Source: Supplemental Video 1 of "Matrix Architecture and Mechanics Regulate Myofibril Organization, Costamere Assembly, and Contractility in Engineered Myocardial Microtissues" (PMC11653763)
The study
The authors seed purified human iPSC-derived cardiomyocytes (about 100 per tissue, no added stromal cells) on synthetic dextran vinyl sulfone fibre matrices hung between pairs of flexible PDMS posts ("fibroTUGs"). They vary fibre alignment, matrix stiffness and post stiffness and test what each does to the tissues.

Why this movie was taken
It is part of the basic description of the platform, showing many tissues of one condition together: aligned fibres, soft matrix (0.68 kPa), soft posts (0.41 N/m). Brightfield, greyscale, no fluorescent marker, no drug treatment mentioned. Single panel: two rows of five complete post pairs (dark horizontal bars), each with a tissue suspended between its upper and lower post. Posts act as force gauges: their displacement reports pulling by the tissue. The methods give 65 frames per second for such recordings and 7 days of culture as standard, but neither is stated for this file; no clock is printed. Scale bar 200 µm.

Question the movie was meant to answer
Do the tissues and posts move, in which direction, and how alike are the tissues across the array in extent and timing?

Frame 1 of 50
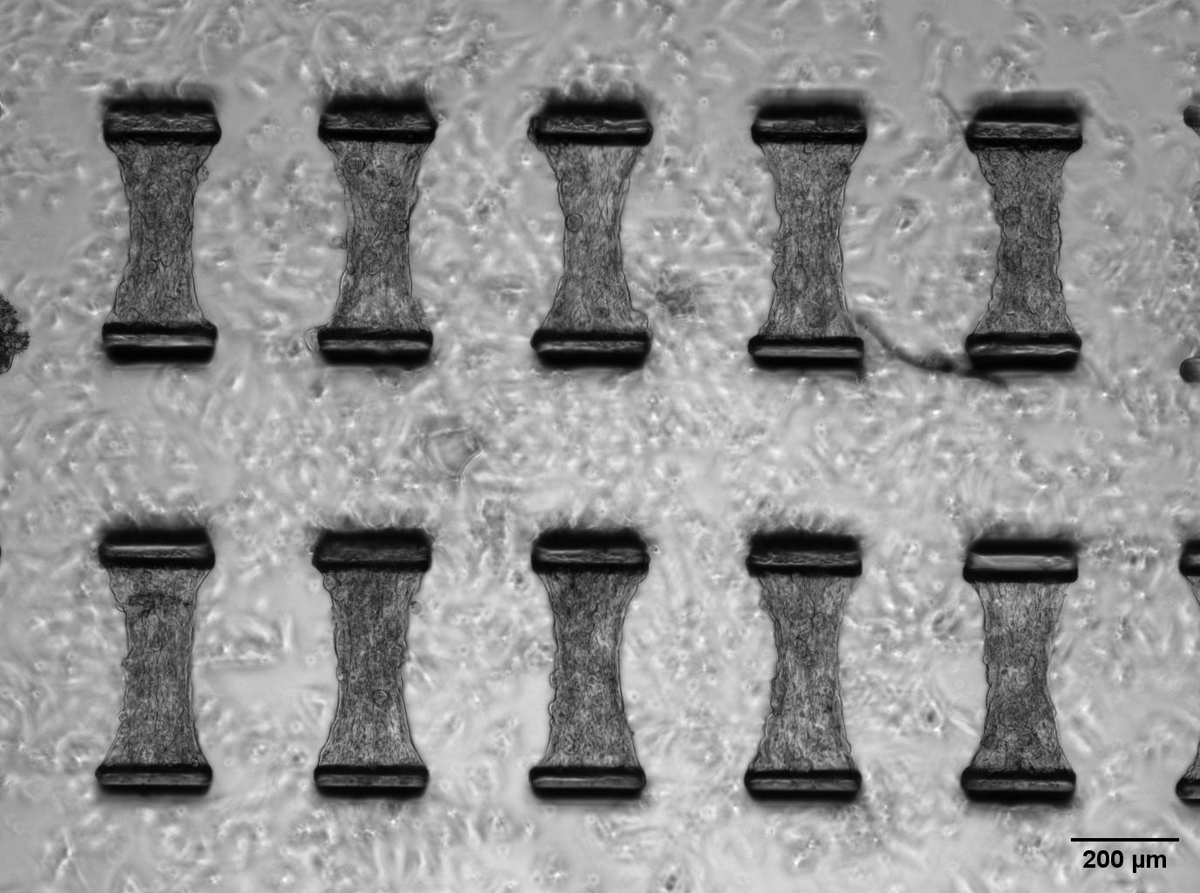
Each of these ten microtissues is a small sheet of iPSC-derived cardiomyocytes stretched between two flexible posts, a miniature heart muscle pulling on springs of known stiffness. In cardiomyocytes generally, an action potential admits calcium, which triggers further release from the sarcoplasmic reticulum; myosin then pulls on actin until calcium is pumped away and the sarcomeres relax. Gap junctions normally spread excitation through a tissue so that its cells shorten together. Here the aligned fibres should direct that shortening along the post-to-post axis, the soft matrix should resist it little, and the soft posts should bend inward visibly. The recording tests whether they do, and how alike the tissues are in extent and timing. Apart from an out-of-focus strand between the fourth and last upper-row tissues, nothing visible joins neighbouring pairs, so each probably sets its own rhythm unless paced.

All ten tissues are intact and attached at both ends, with a lengthwise grain that fits cells following the fibres. Every one is broad at its posts and narrow at mid-length, with inward-curving free edges, which suggests compaction under sustained tension rather than a single beat. A few rounded cells sit on or beside the sheets, while out-of-focus cells below probably missed the matrices at seeding. One still frame cannot show which tissues are relaxed and which are mid-contraction.

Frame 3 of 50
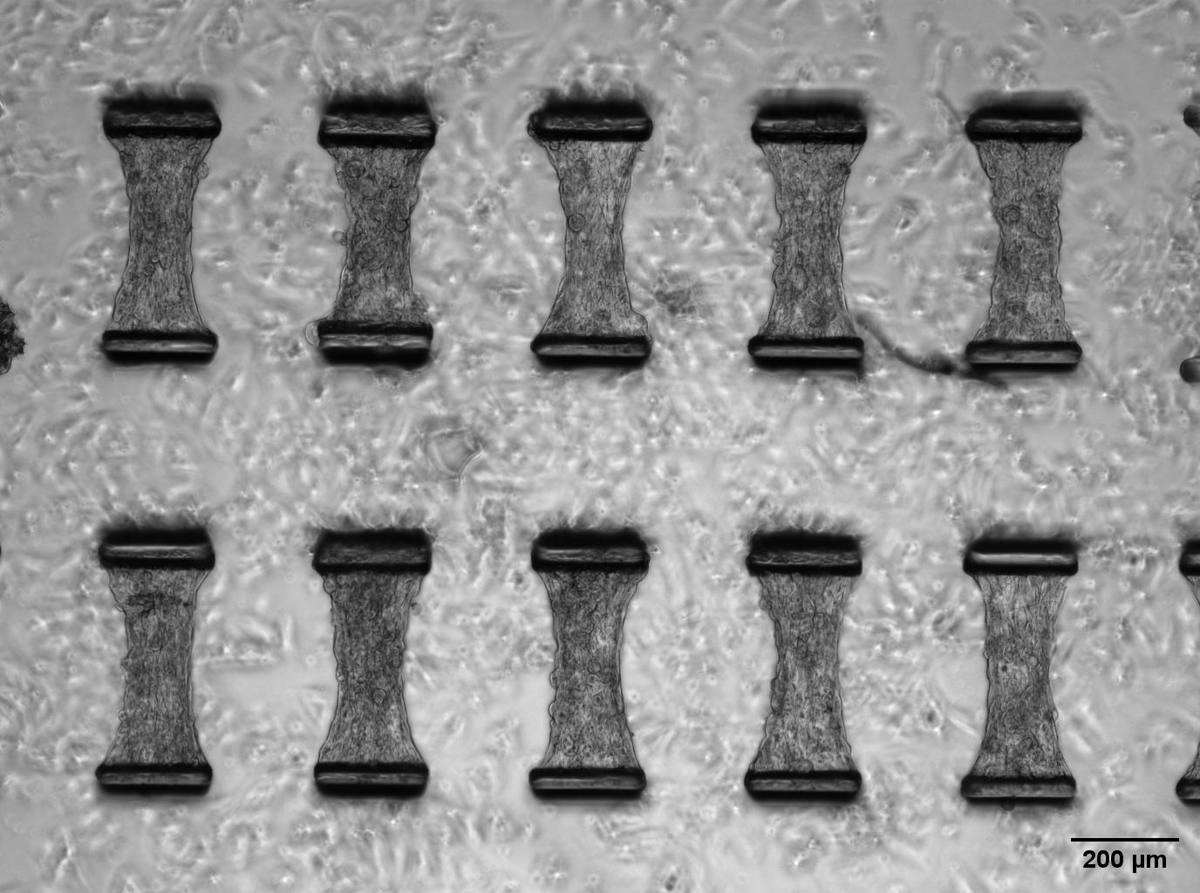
The tissues are beating, and each keeps its own time. The right-end tissue in both rows and the first upper-row tissue were near full contraction at the start and have now relaxed: their posts have sprung apart by 11-14 µm each and the sheets have lengthened. The third upper-row tissue was about half shortened and has also let go. The second upper-row tissue does the opposite, drawing both posts inward, while the third and fourth lower-row tissues reached their peak and largely recovered within the interval, and the second lower-row tissue is starting to pull. This staggering argues against common pacing and fits separate pacemaker activity. The out-of-focus cells beneath also shift by a few tenths of a micrometre and back, so at least some of them are beating cardiomyocytes.

Posts move along the fibre axis by roughly 10-14 µm, or about 4-6 µN per post at 0.41 N/m, so sarcomere shortening is being delivered lengthwise. Relaxation presumably reflects calcium removal and cross-bridge detachment, with the bent posts restoring length. The waists persist in relaxed tissues, supporting standing compaction. Human cardiomyocyte twitches last hundreds of milliseconds (about 400 ms in one engineered heart tissue, PMC10828555), yet twitches here span only two or three frames, so the frames are probably spaced wider than 65 per second implies, and peaks may be missed.

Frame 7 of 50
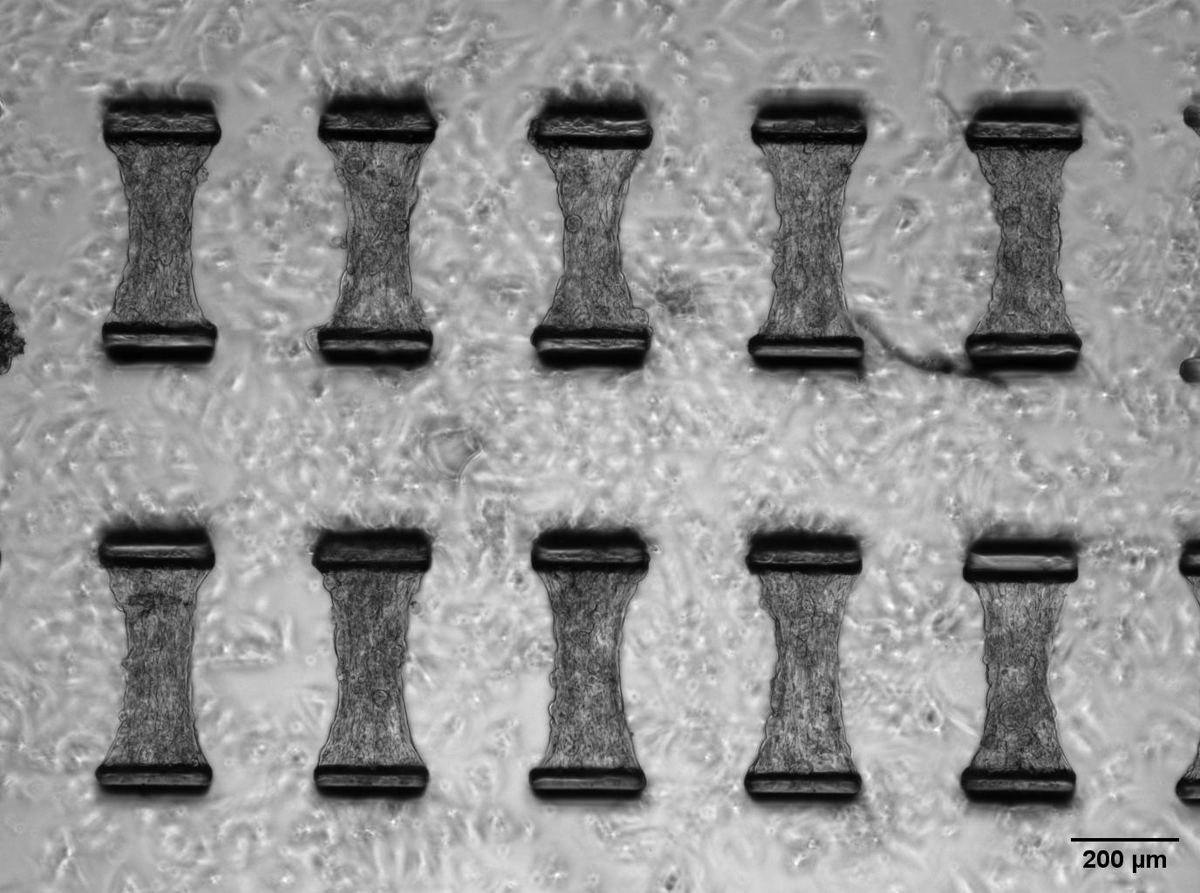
The array is going through a second round of beats. The lower right-end and third upper-row tissues, contracting at the start and then relaxed, begin to shorten first; the last and first upper-row tissues join them a frame later. All four now bend both posts inward by about 11-12 µm. A repeat after about six frames would take only 0.1 s at 65 per second, too fast for human cardiomyocytes, so these frames are almost certainly spaced wider.

The other tissues twitched at different moments: the two leftmost lower-row tissues peaked and recovered first, as the second upper-row tissue finished letting go. The fourth upper-row tissue then pulled in within one frame, held for a second frame and released within the next, so both its rise and its fall are faster than this sampling resolves, and calcium release and removal cannot be compared. The four that recur nearly together probably share similar intrinsic rates; they are not all neighbours and no tissue links them, so coupling is unlikely, though too few beats are seen to be sure.

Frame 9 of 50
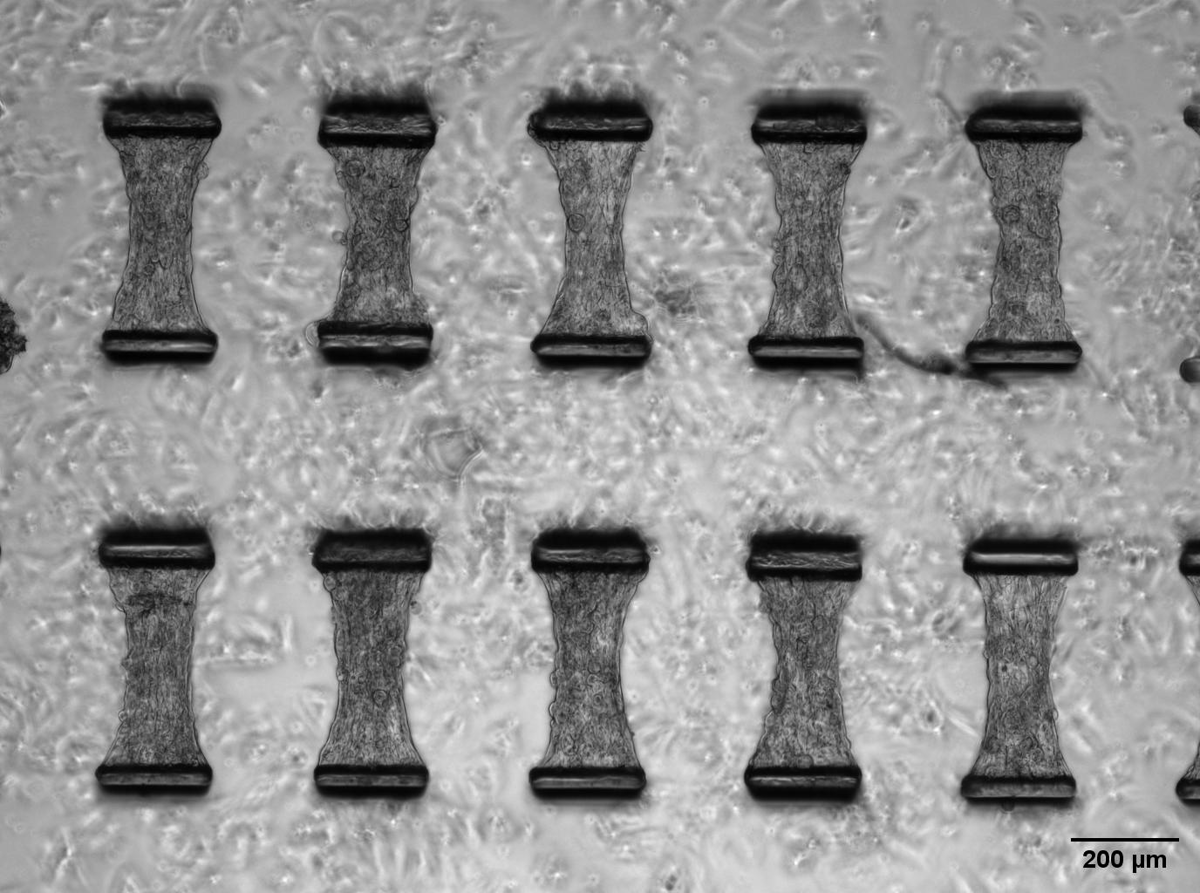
Three more tissues have now repeated their beats, so the shared rate extends well beyond the four that recurred together earlier. The third and fourth lower-row tissues contract together one frame after the previous note, and the second upper-row tissue follows a frame later. All three last shortened about six frames ago. The tissues are therefore running at similar rates but at different points in the cycle, as separate pacemakers of similar intrinsic rate would. Two beats cannot rule out slow drift.

Relaxation differs more. The third lower-row tissue recovers within one frame, whereas the fourth still holds both posts inward by roughly 10-15 µm, perhaps through slower calcium removal or cross-bridge detachment, or a later peak missed between frames. Among the four contracted earlier, the third upper-row and lower right-end tissues lengthen first; the first and last upper-row tissues follow a frame later. The two leftmost lower-row tissues and the fourth upper-row tissue stay at rest, between beats.

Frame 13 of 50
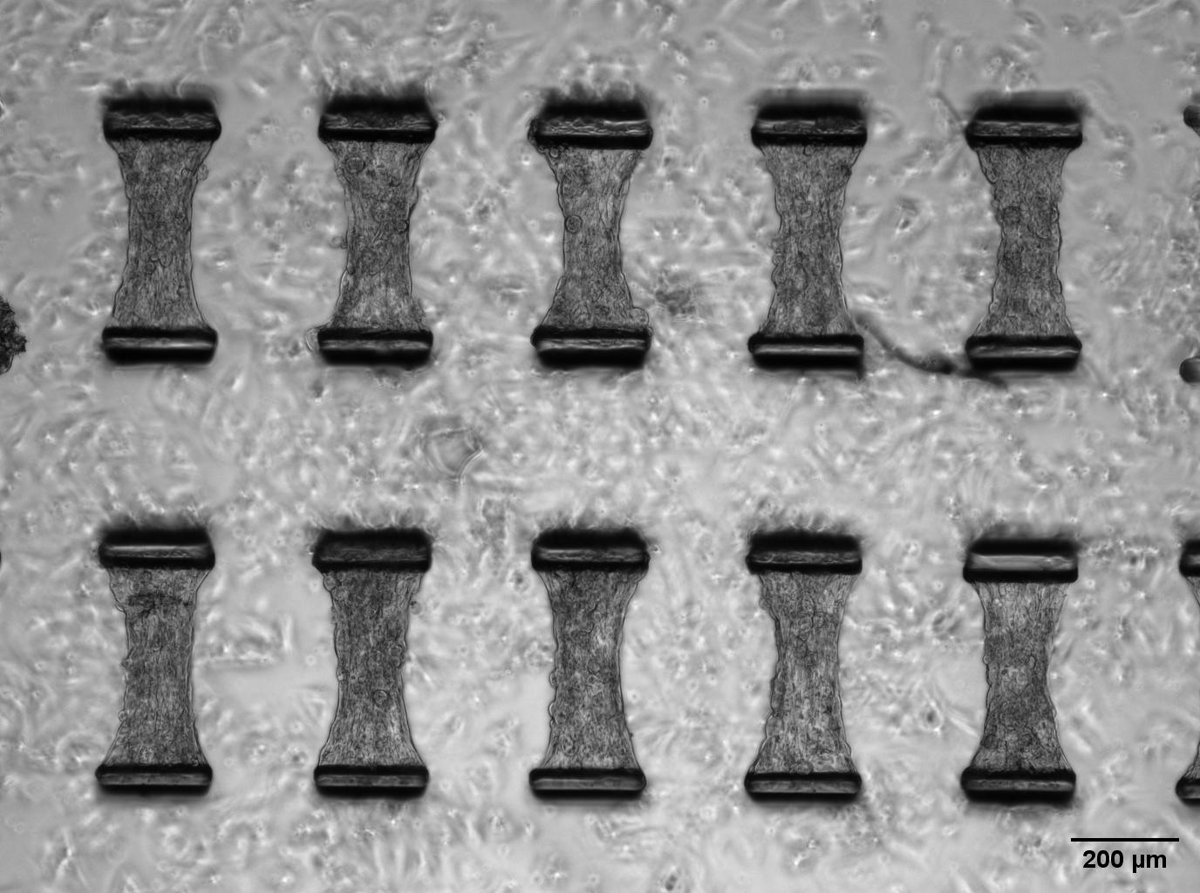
The array is entering a third round of beats at nearly the same interval, so the rhythm within each tissue looks regular, though 13 frames cannot exclude drift. The same four tissues contract again about six frames after their last beat, but they are now less closely aligned: the lower right-end one again starts early and is fully shortened, the third upper-row tissue draws both posts inward sharply, while the last and especially the first upper-row tissues are only part-way in. Six frames ago all four were equally shortened, so the first upper-row tissue may have a slightly longer cycle. Such slippage, without a link between them, fits separate pacemakers of similar rate.

The two leftmost lower-row tissues twitched and recovered in between, the first releasing later than the second. Then the fourth upper-row tissue peaked, about six frames after its last beat, and is now letting go. The fourth lower-row tissue let go one frame after the third, so its longer hold may partly reflect later onset.

The strand between the fourth and last upper-row tissues brings no simultaneous beating: the last is still shortening as the fourth releases, so coupling is not evident.

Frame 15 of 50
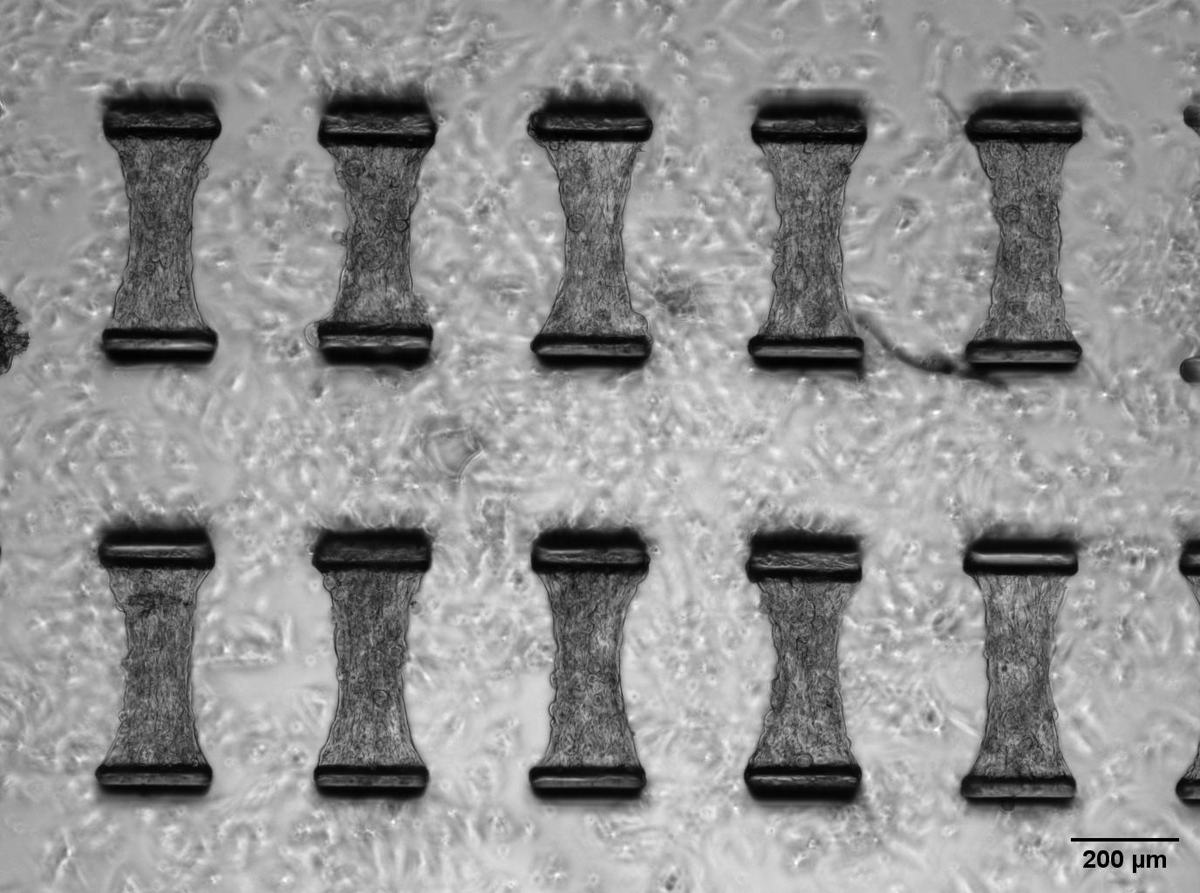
The rhythm is passing to the tissues that beat later in the cycle, and one may be slipping relative to its neighbour. The third lower-row tissue contracts one frame after the previous note, six frames after its last beat, and has mostly recovered by the next. The second upper-row tissue also repeats after six frames, drawing both posts inward by roughly 8 µm. The fourth lower-row tissue, which shortened fully with the third last time, is less than half shortened while the third peaks, then reaches its full pull a frame later. Its cells probably fire at a slightly slower intrinsic rate, which argues against a common pacer. This later onset also supports timing, rather than slower calcium removal, as a reason for its apparently longer hold last round.

The lower right-end tissue lets go first and the third upper-row tissue next. The first and last upper-row tissues only reach their peak as those two release, then let go within one frame. The two leftmost lower-row tissues and the fourth upper-row tissue are between beats.

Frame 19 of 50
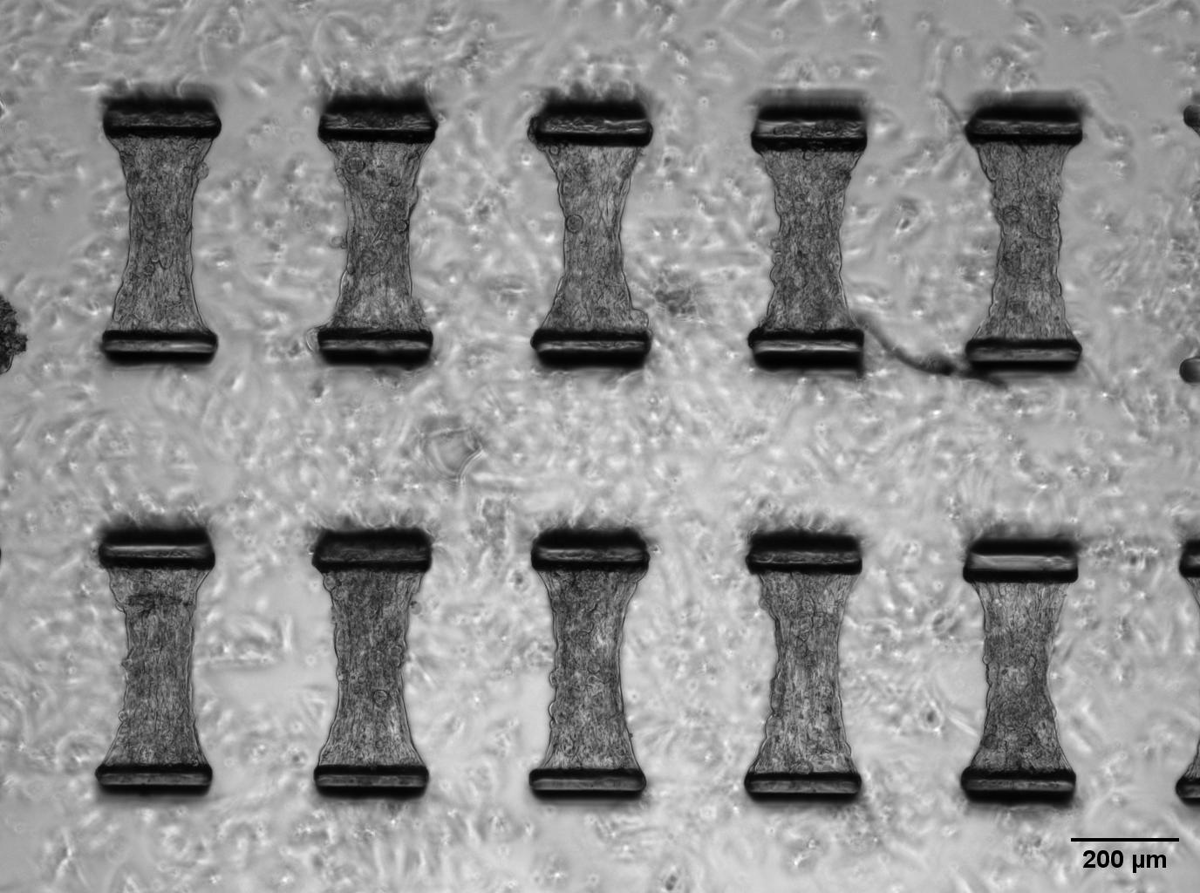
The array has completed its third round and is opening a fourth, and the same lower right-end tissue leads again. It had just begun to pull one frame ago, and now its sarcomeres have shortened enough to bend both posts inward by about 12 µm. Its sheet looks darker, probably because shortening cells thicken and scatter more light. The third upper-row tissue is about half shortened, the last upper-row tissue is starting, and the first is still at rest. All four were equally shortened at frame 7, so they are spreading apart: the lower right-end tissue repeats about every six frames, the first upper-row tissue more slowly. Tissues sharing one pacemaker could not separate in this way.

In between, the second upper-row and fourth lower-row tissues let go within about a frame. The two leftmost lower-row tissues gave full twitches of about 11-13 µm per post, the second starting first and releasing first. The fourth upper-row tissue contracted as they let go, about six and a half frames after its last beat, and it is still strongly shortened.

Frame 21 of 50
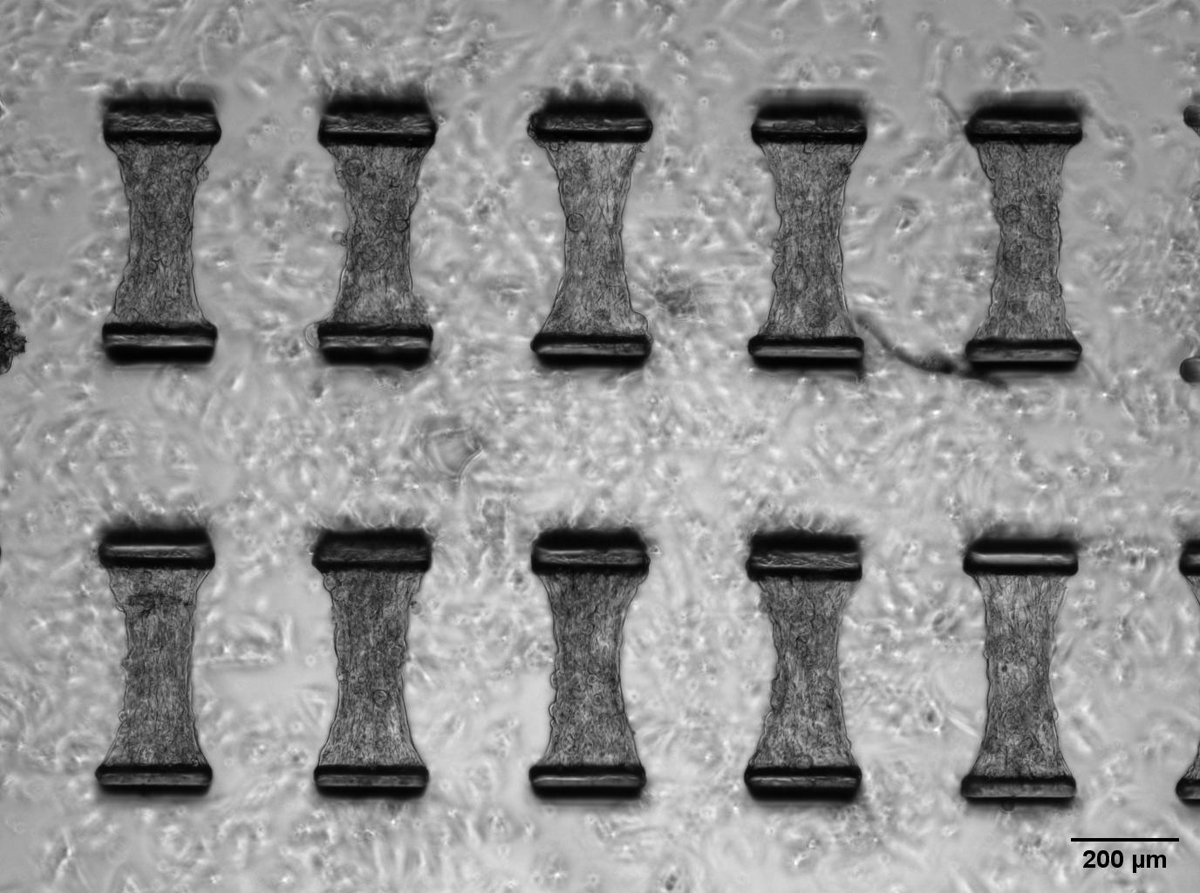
The fourth round is sweeping through the array in roughly its earlier order, each tissue apparently firing from its own pacemaker. The first, third and last upper-row tissues contract one frame after the previous note, six to seven frames after their last beats. The third and last have now lengthened, while the first is only now at its peak. They were equally shortened at frame 7, so the first is falling behind through a longer cycle, with no need to suppose slower relaxation.

The third lower-row tissue also peaked and is about half released. The second upper-row and fourth lower-row tissues now bend their posts inward by roughly 7-11 µm. The fourth lower-row tissue trails the third by about one frame, whereas they began together, so its slower intrinsic rate looks more likely, although each beat is uncertain by part of a frame. The fourth upper-row and lower right-end tissues have relaxed, and the two leftmost lower-row tissues remain between beats.

